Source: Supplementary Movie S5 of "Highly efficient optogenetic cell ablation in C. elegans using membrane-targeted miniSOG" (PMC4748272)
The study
The authors work with miniSOG, a genetically encoded protein that makes reactive oxygen species under blue light, in living C. elegans. They send it to different places inside cells (mitochondria or membranes), express it in different tissues, and test what illumination does to the cells and the animals.

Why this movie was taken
It is the behaviour test for cholinergic motor neurons. The worms carry Punc-17-PH-miniSOG: miniSOG fused to a membrane-targeting PH domain, expressed in these neurons. Two panels play side by side: left, labelled "before illumination"; right, labelled "after illumination", immediately after 3 min of blue light pulsed at 2 Hz (460 nm LED, about 2 mW/mm²). Young adults are used in these illumination experiments. The images are greyscale views of whole worms on a plate; no fluorescent marker is shown. Each panel has a clock running from 00:00 to 00:29, apparently minutes:seconds. No scale bar. It is not stated whether both panels show the same individuals.

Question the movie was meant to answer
How do these worms move and hold their bodies before and after blue light, and is there any difference?

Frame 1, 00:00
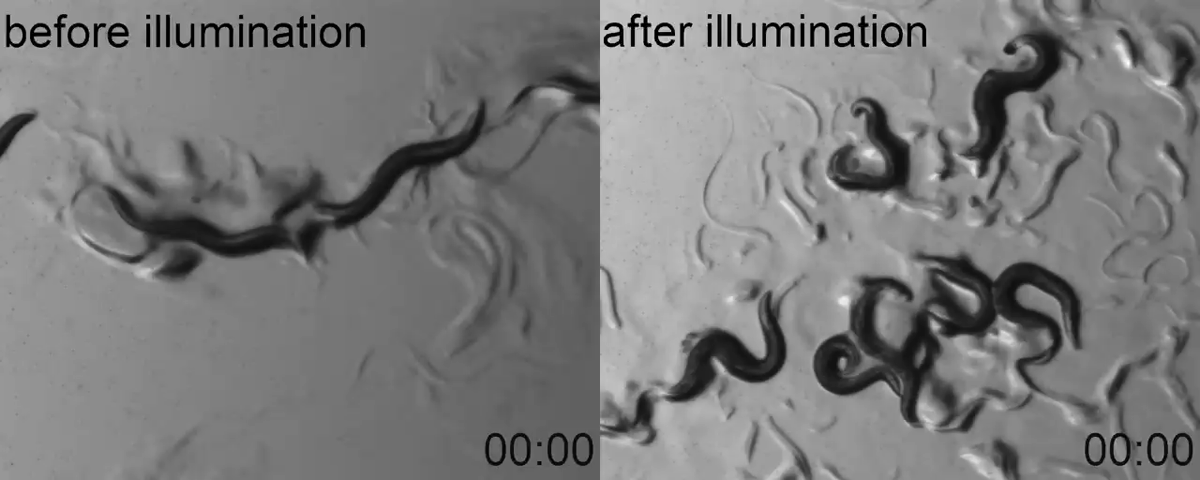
In C. elegans, cholinergic motor neurons drive crawling by releasing acetylcholine onto body-wall muscle, which contracts on the dorsal or ventral side. Those neurons also excite GABAergic motor neurons, which relax the opposite side (PMC2787625). Because a worm on agar lies on its flank, this alternation produces dorsoventral bends, and stretch feedback within the motor circuit helps pass them along the body. Here unc-17, the vesicular acetylcholine transporter gene, lends its promoter to put miniSOG in these cells, and the PH domain holds it at the membrane. Blue light should generate reactive oxygen species there, probably oxidizing nearby lipids and proteins, so the test is whether the neurons can still coordinate the muscles.

Before illumination, the worms hold extended bodies with shallow, smoothly alternating bends, as expected of a working crawling circuit. After the 3 min of light, the worms already hold abnormal postures: in the cluster one end is wound into a tight coil, an isolated worm bends round on itself with one hooked end standing clear, and others have hooked ends or deep loops. Muscle contraction therefore seems poorly balanced between the two sides, though not abolished, since limp paralysis would not readily give such curls. Whether neurons are overexcited, failing unevenly or dying cannot be judged from posture. One frame cannot show movement either, and crowding of these worms could contribute to some bends.

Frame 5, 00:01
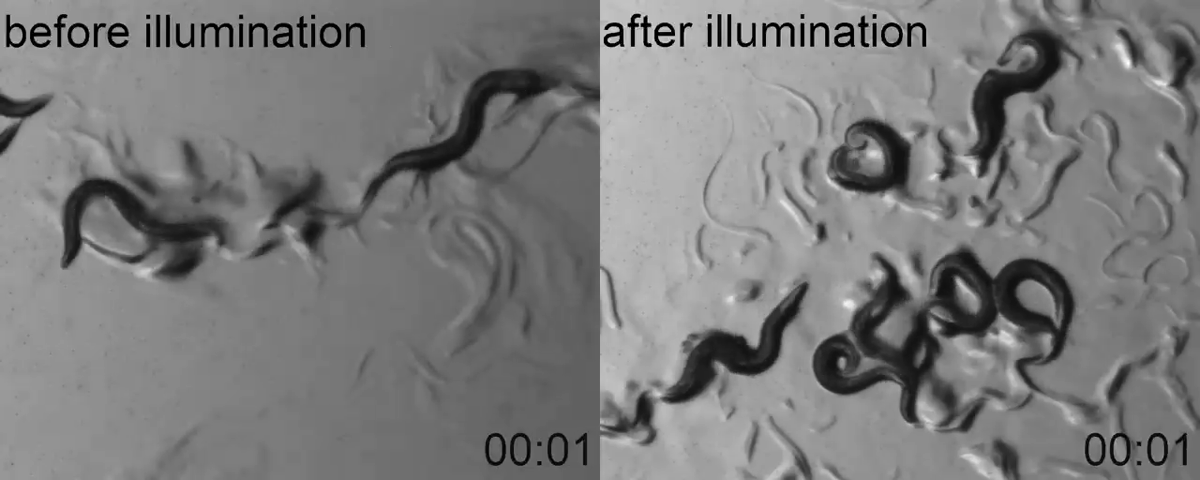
Before illumination, the motor circuit turns bending into travel. In under two seconds, two worms glide lengthwise away from each other, by roughly a quarter and two-fifths of a body length. One worm's leading end carves round an arc and the body behind follows nearly the same path, so the bends stay almost fixed on the agar while the animal slides through them. That requires each body region to repeat the contraction of the region ahead of it, as a propagating wave does.

After illumination, the muscles still contract but the worms barely leave their places. The isolated worm winds its projecting hooked end down onto its own loop, so it is now a closed spiral, and the rightmost worm pulls its free end in until it meets its own body. A clustered worm deepens its curve and another partly straightens one end, while the tight coil in the cluster holds. This rules out complete paralysis in the moving worms and suggests that local bending persists without an effective travelling wave. Uneven cholinergic drive is a probable cause, but one second cannot exclude a pause or hindrance by neighbours.

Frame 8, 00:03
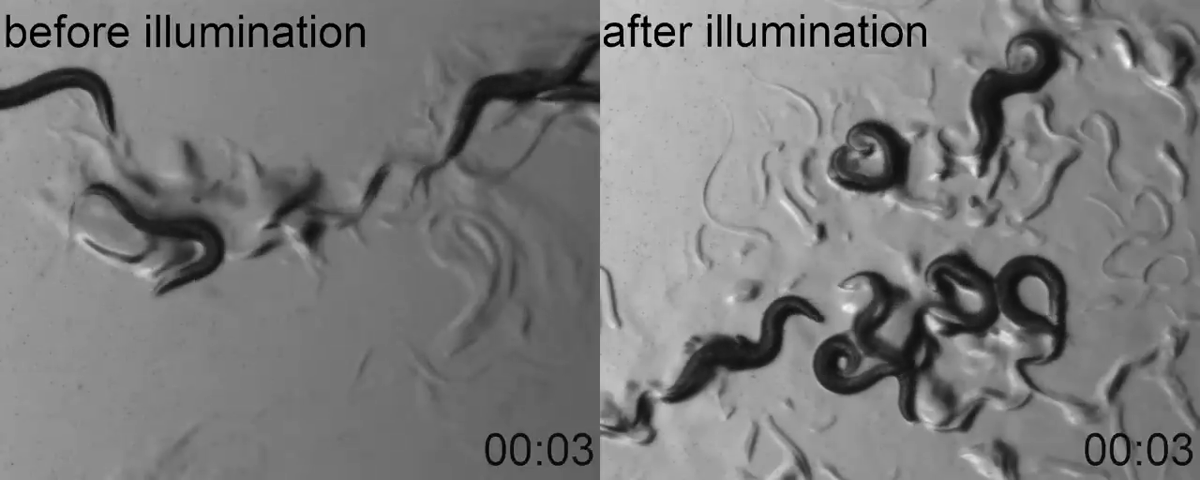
Before illumination, the motor circuit not only propagates bends but also steers and changes the direction of travel. One worm's narrow, probably tail, end now withdraws along the arch it occupied, while its other end emerges and turns sharply back alongside the body. If this worm was one of those gliding apart earlier, it has switched direction, perhaps from reversing to forward crawling with a deep, omega-like turn. In C. elegans, A-type cholinergic motor neurons serve backward movement and B-type serve forward. A neighbour swings its leading end from one side to the other as it advances, starting new bends.

After illumination, the worms still bend their ends, but their midbodies hardly shift over nearly two seconds. One free end arches over into a hook, a clustered worm's end curls, and the uppermost curl tightens. This supports the loss of an effective travelling wave: these bends do not become travel. Uneven motor output could explain this, but frames cannot distinguish too much acetylcholine release from too little.

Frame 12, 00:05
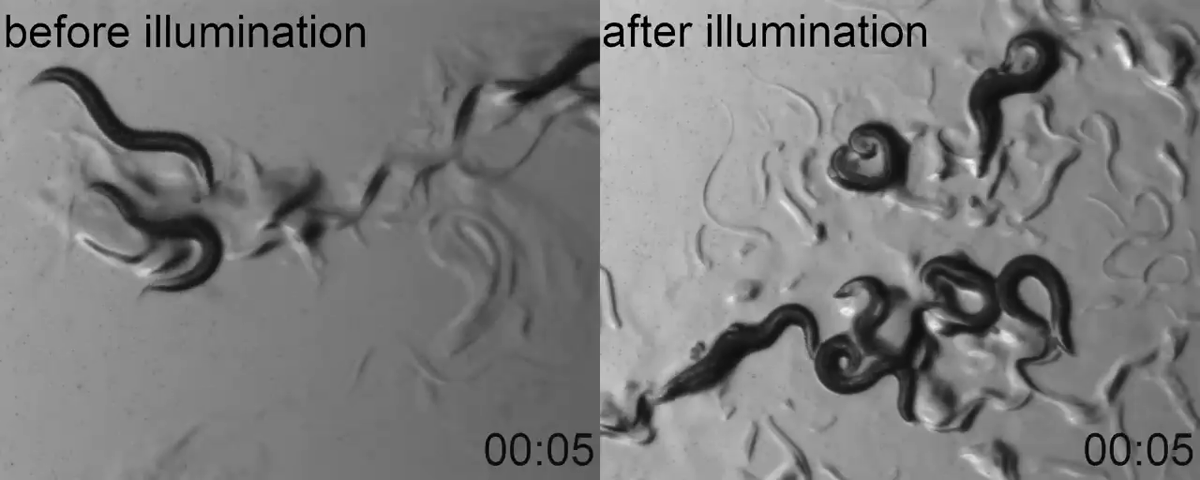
Before illumination, the motor circuit keeps making fresh bends at the leading end and handing them backward. The upper worm swings that end upward and then down again over about two seconds, while its body slides in behind along the curves already laid down. The worm below advances slightly along its own bend, stalls, then slips back, so it probably switched briefly from forward to backward drive. Staying in one spot is therefore not abnormal in itself; this worm still shifts lengthwise along its track.

After illumination, the muscles can still relax as well as contract. The rightmost worm opens its closed loop into a hook, and the lower-left worm flattens its midbody bends while its free end arches down to a neighbour. That argues against fixed contracture in these two, and suggests local, poorly coordinated control, although contact may constrain them. The compact spiral holds almost unchanged, so impairment seems to differ between worms. None makes clear progress.

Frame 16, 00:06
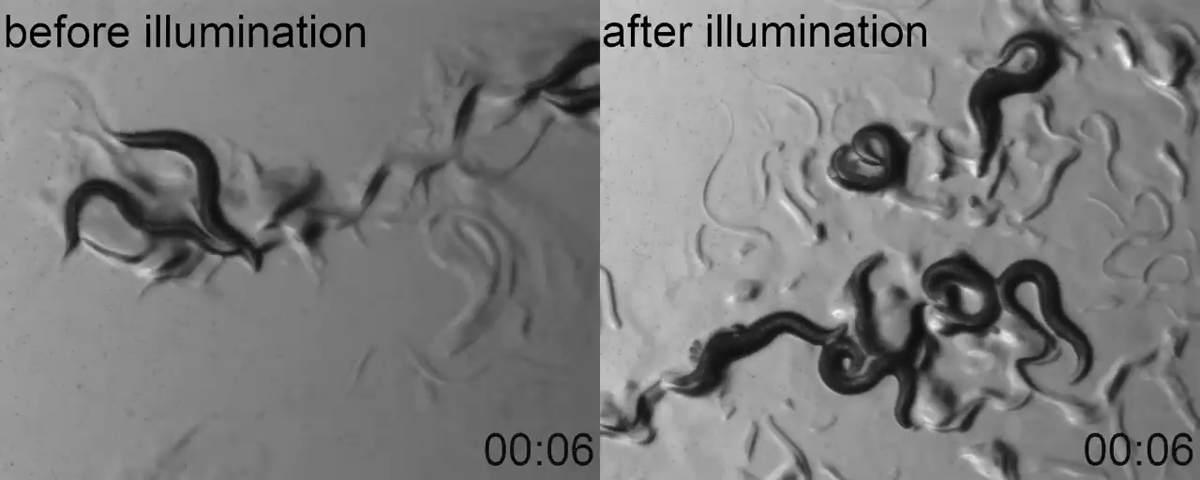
Before illumination, the motor circuit sustains one worm's wave while it reverses another's. The upper worm keeps its direction: the end it had just swung up and down crosses the neighbour and emerges beyond it, and the rear follows through the same bends, leaving an empty groove. The lower worm goes on slipping back, withdrawing its deep hook and pushing its opposite end round an arch already in the agar. It then stalls and starts to return, so its drive has probably switched between A- and B-type motor neurons. The two worms are in contact by then, so touch may contribute.

After illumination, one worm turns bending into a little travel. The rightmost extends and curves its free end while its trailing limb narrows as the tapering rear slides through it, so a wave can still pass along this body. The other worms mostly bend near their ends: the clustered worm unfurls its hooked end and the lower-left flattens its arch with only a slight forward shift. Even the spiral's inner end moves, so that worm is not completely immobile, but it does not uncoil. Crowding may hold some animals back, yet the spiral worm lies apart from the cluster.

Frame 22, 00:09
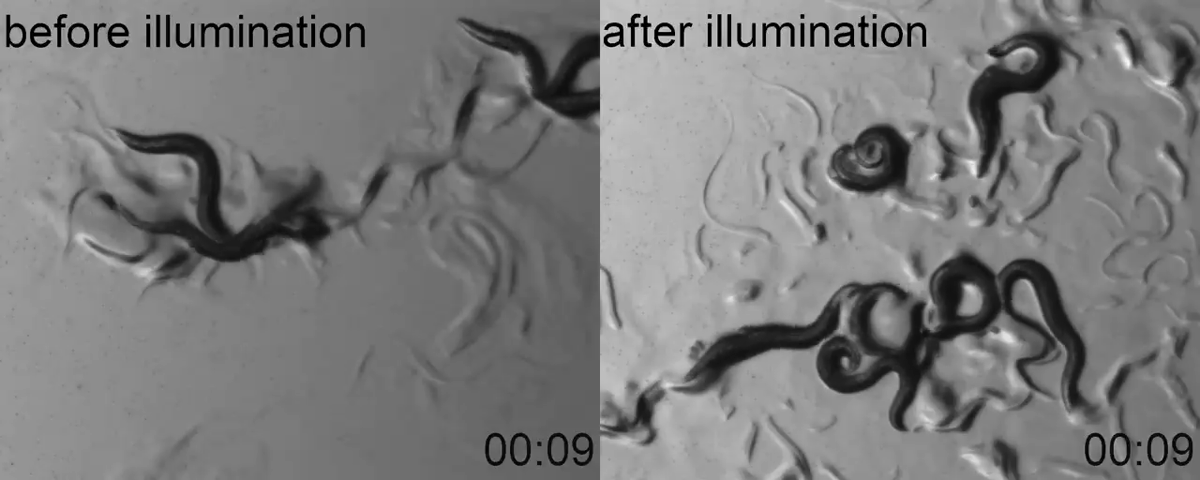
Before illumination, the motor circuit sustains a run in one worm and reverses another. The lower worm, having just switched direction, draws its rear out of the arch while its front follows the existing groove beyond its neighbour. Its wave therefore carries the whole body along. The upper worm first pushes its leading end farther past that neighbour, then withdraws it as the opposite end extends back along its old path, so its drive probably now switches between A- and B-type neurons too, perhaps prompted by touch.

After illumination, coordinated travel survives in the rightmost worm. It slides through its own arch, its rear leaving a nearly empty groove by 00:09 as its hooked end swings out and extends, which requires bends to pass in sequence along the body. The others still mainly move their ends: the clustered worm sweeps its free end over into an arch, and the lower-left worm straightens and reaches over it. The uppermost worm opens its loop, while the spiral worm rewinds its inner end without uncoiling. Loss of coordination thus differs between animals; damaged cholinergic output remains the probable cause.

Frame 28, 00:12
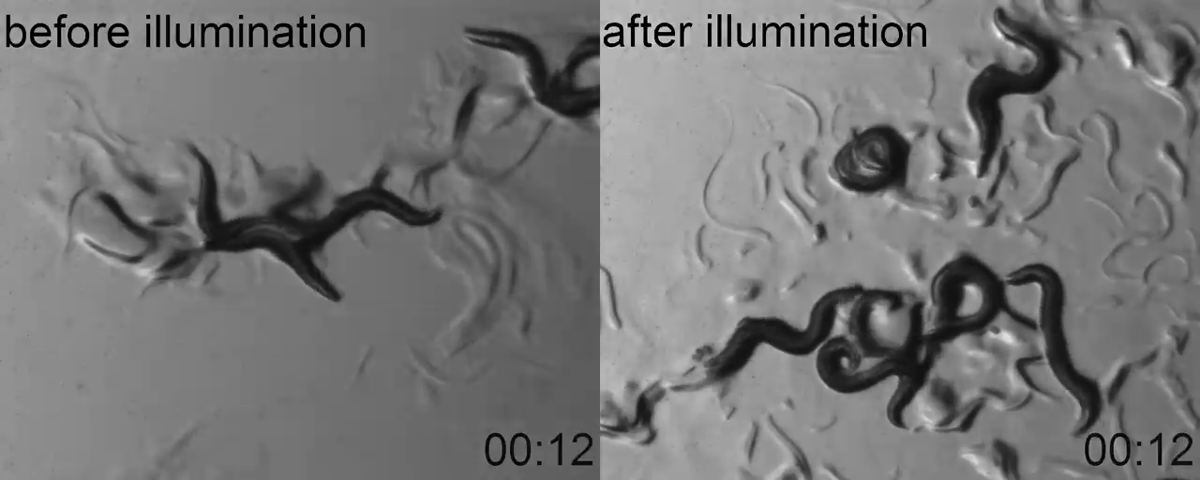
Before illumination, the motor circuit keeps both worms' waves running even while their bodies press together. The upper worm first holds its place, then withdraws its outer end down the track it had just extended along, so its drive has probably switched again. The lower worm's rear also draws in, and two ends emerge beyond the contact: one follows an existing groove before bending out of it, and about a second later the other branches off at an angle. Their overlap hides which end belongs to which worm, but contact clearly does not prevent travel.

After illumination, bending is not confined to the ends. The lower-left worm deepens alternating bends along its body and pulls its rear forward out of its groove by about a tenth of a body length, so it gains a little ground toward the cluster. The uppermost opens its hook into an S, so dorsoventral alternation survives in part. The rightmost worm's slide slows to a slip, drawing in its upper end as the lower one extends; propulsion persists but is weak. The spiral worm stays wound, with only a tip crossing its coils, which again suggests uneven impairment of cholinergic output.

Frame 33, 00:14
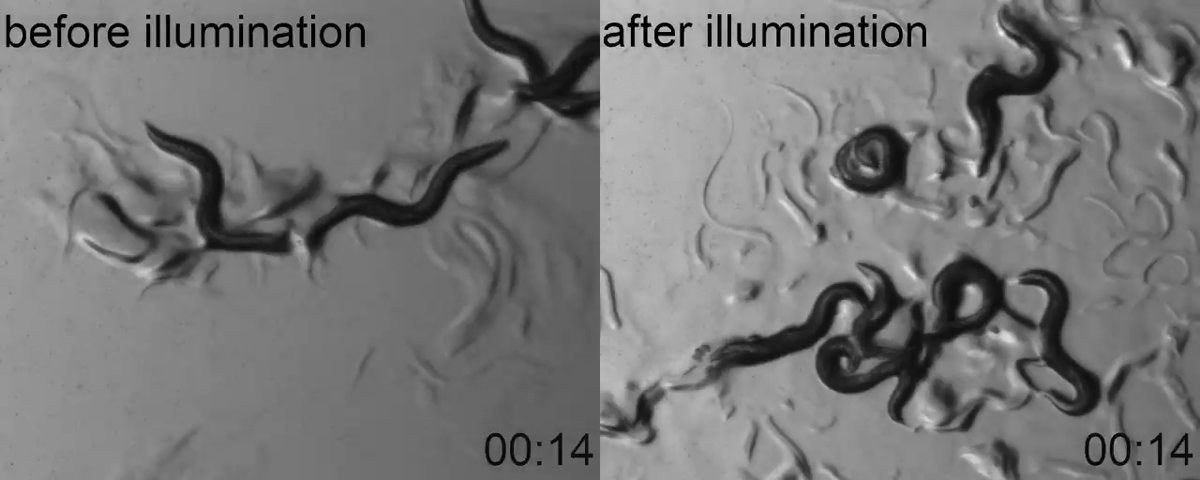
Before illumination, the motor circuit frees both worms by driving their waves in opposite directions. The angled end retreats along its own path while the upper worm's outer end pushes out again. The two belong to the same animal, which resolves the earlier ambiguity and means that its drive has probably switched between A- and B-type neurons once more. The other worm swings its front end up into a new bend and slides through it, drawing its rear clear within about two seconds.

After illumination, the muscles keep making strong bends without comparable travel. The rightmost worm folds its lower end back into a hook while its upper end stays nearly in place, so its slide has paused. The lower-left worm flattens bends along its body, and a tip curls upward in the cluster, though overlap hides its owner. The spiral worm only loosens slightly at its centre, and the uppermost pauses. Uneven cholinergic output still fits, but entanglement may restrain the clustered animals.

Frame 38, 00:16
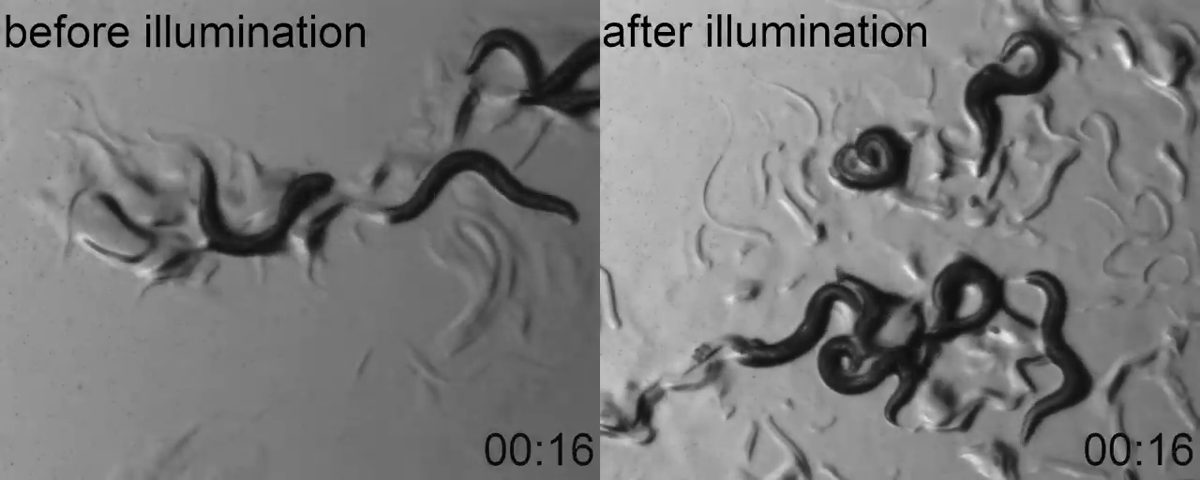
Before illumination, the motor circuit turns one head-end swing into a full travelling wave. The freed worm curls its leading end from one side to the other, and the resulting crest stays fixed on the agar while the body slides through it and the rear pulls clear of its neighbour, all within about two seconds. The neighbour withdraws its outer end along its own track as its opposite end emerges and rises, so its drive has probably switched again between A- and B-type neurons.

After illumination, the muscles can form an almost normal wave. The rightmost worm swings its hooked lower end out into a shallow bend and its upper end draws in slightly, another small slip rather than a run. The uppermost worm recoils its free end into a loop while its lower body stays put, and the lower-left worm slips slightly toward the cluster. The spiral worm shifts only its inner coils. Bending strength therefore seems less affected than its sequencing along the body, consistent with uneven cholinergic output.

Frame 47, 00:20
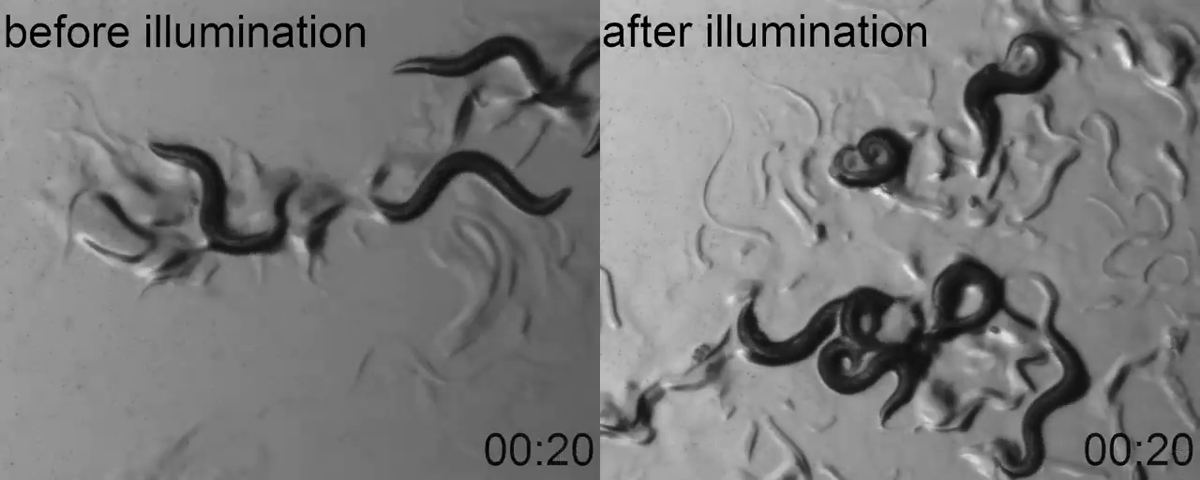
Before illumination, the motor circuit again reverses a run without losing the wave. The freed worm sweeps its leading end down and slides forward, drawing its rear out of its groove, then backs along the same track until the rear reoccupies it and the front lifts into a new bend. Its neighbour first pushes the end nearer that worm straight out, as it had begun to do, then draws it in as the other end advances and curls outward. Both have probably switched between A- and B-type drive.

After illumination, the rightmost worm again shows that propulsion can survive. Its upper end leaves an empty groove as the body slides about a third of its length through its bends and the lower end pushes out, mostly within two seconds, before hooking and slowing. In the cluster, one end rises and curls over while a second end beneath it hooks inward; together they outline a ring, so it need not be one animal's coil, though both ends bend strongly. The lower-left worm's outer end hooks upward. The spiral worm loosens slightly and a tip shows beneath its coils, while the uppermost loop, the cluster's large loop and its small coil persist. This variation fits uneven cholinergic impairment.

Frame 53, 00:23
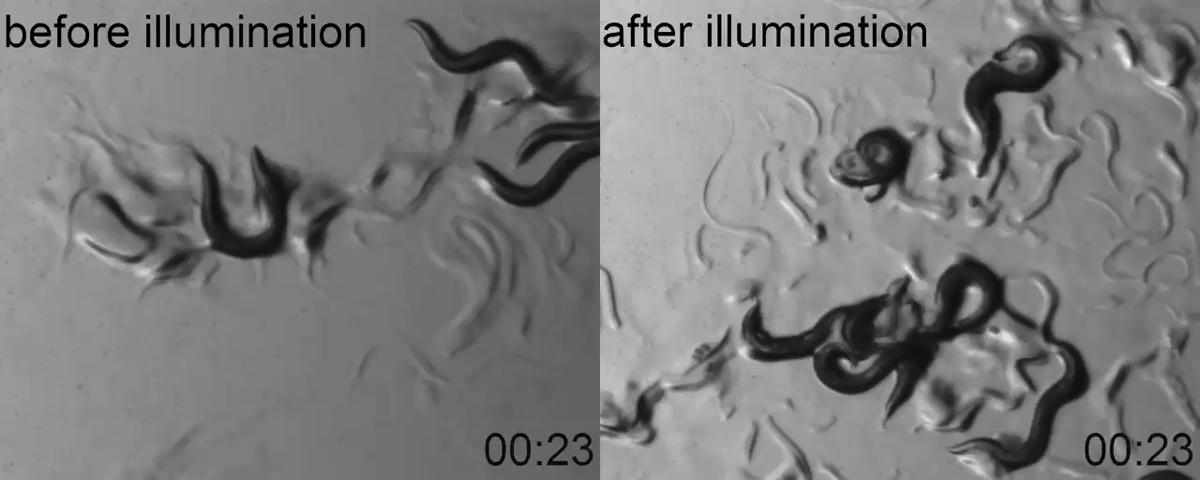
Before illumination, the motor circuit converts a single leading-end swing into a sustained run. The freed worm curls that end up, and within about two seconds the body follows through the same crest and trough while the rear leaves an empty groove. Its former neighbour withdraws its outer end as the opposite end rises, probably another switch between A- and B-type drive. The upper-right worm also draws one end back, then lifts it onto a new course.

After illumination, the muscles keep reshaping their bends without producing a comparable run. In the cluster, the ring fills in as the bends tighten or overlap, and then a thin tip pushes up beside it; overlap hides whether this is one of the ends that formed the ring. The lower-left worm's body flattens behind its hooked outer end. The rightmost worm unhooks and extends its lower end with only a small slip, so its run has not continued. The spiral worm pushes one tip farther out beneath its coils but stays curled, while the uppermost mainly shifts its loop's free end. Uneven cholinergic drive remains likely, but too much and too little release still look alike here.

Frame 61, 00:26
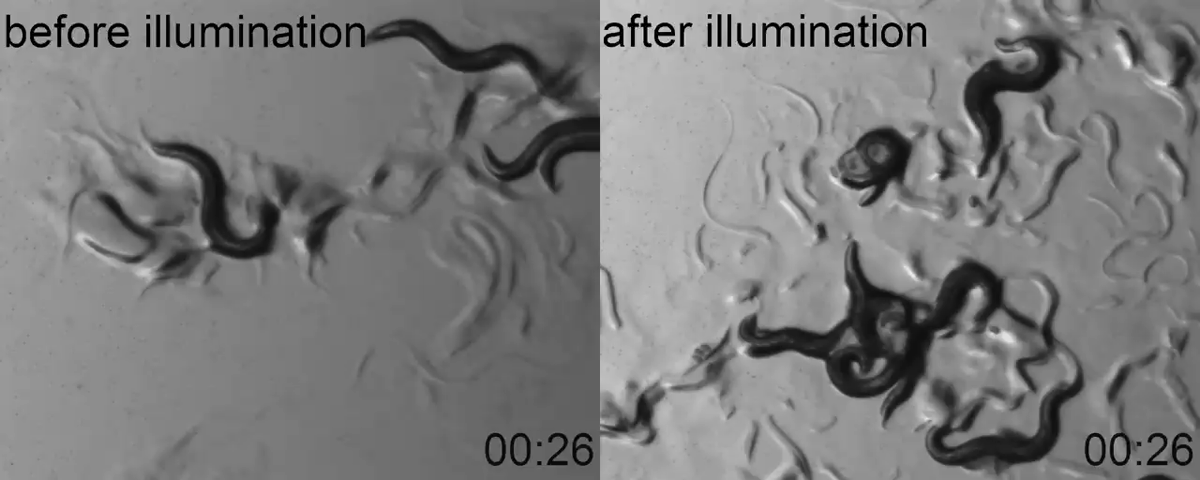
Before illumination, the motor circuit keeps turning leading-end swings into travel. The isolated worm extends one end and bends it to a new side while its rear draws back through the old U-shaped bend. The upper-right worm also advances, and a neighbour beside it reaches out, then pulls that end back before re-forming a hook.

After illumination, propulsion briefly recovers in more than one worm. The rightmost worm resumes travel: its upper body thins and leaves an empty groove over about a quarter of a body length as its lower end extends, then hooks back. In the cluster, one limb of the large loop empties between 00:24 and 00:26, so an animal there also slides along its length and the loop, which earlier seemed persistent, is not fixed. A raised tip hooks and then straightens at the same time; it may be that animal's other end, but overlap hides the connection. The uppermost worm opens its loop only at the free end, and the spiral worm retracts and extends its tip without uncoiling. Impairment thus looks intermittent as well as uneven: some motor circuits can still sequence bends, probably with unreliable cholinergic drive, although entanglement may also limit runs.

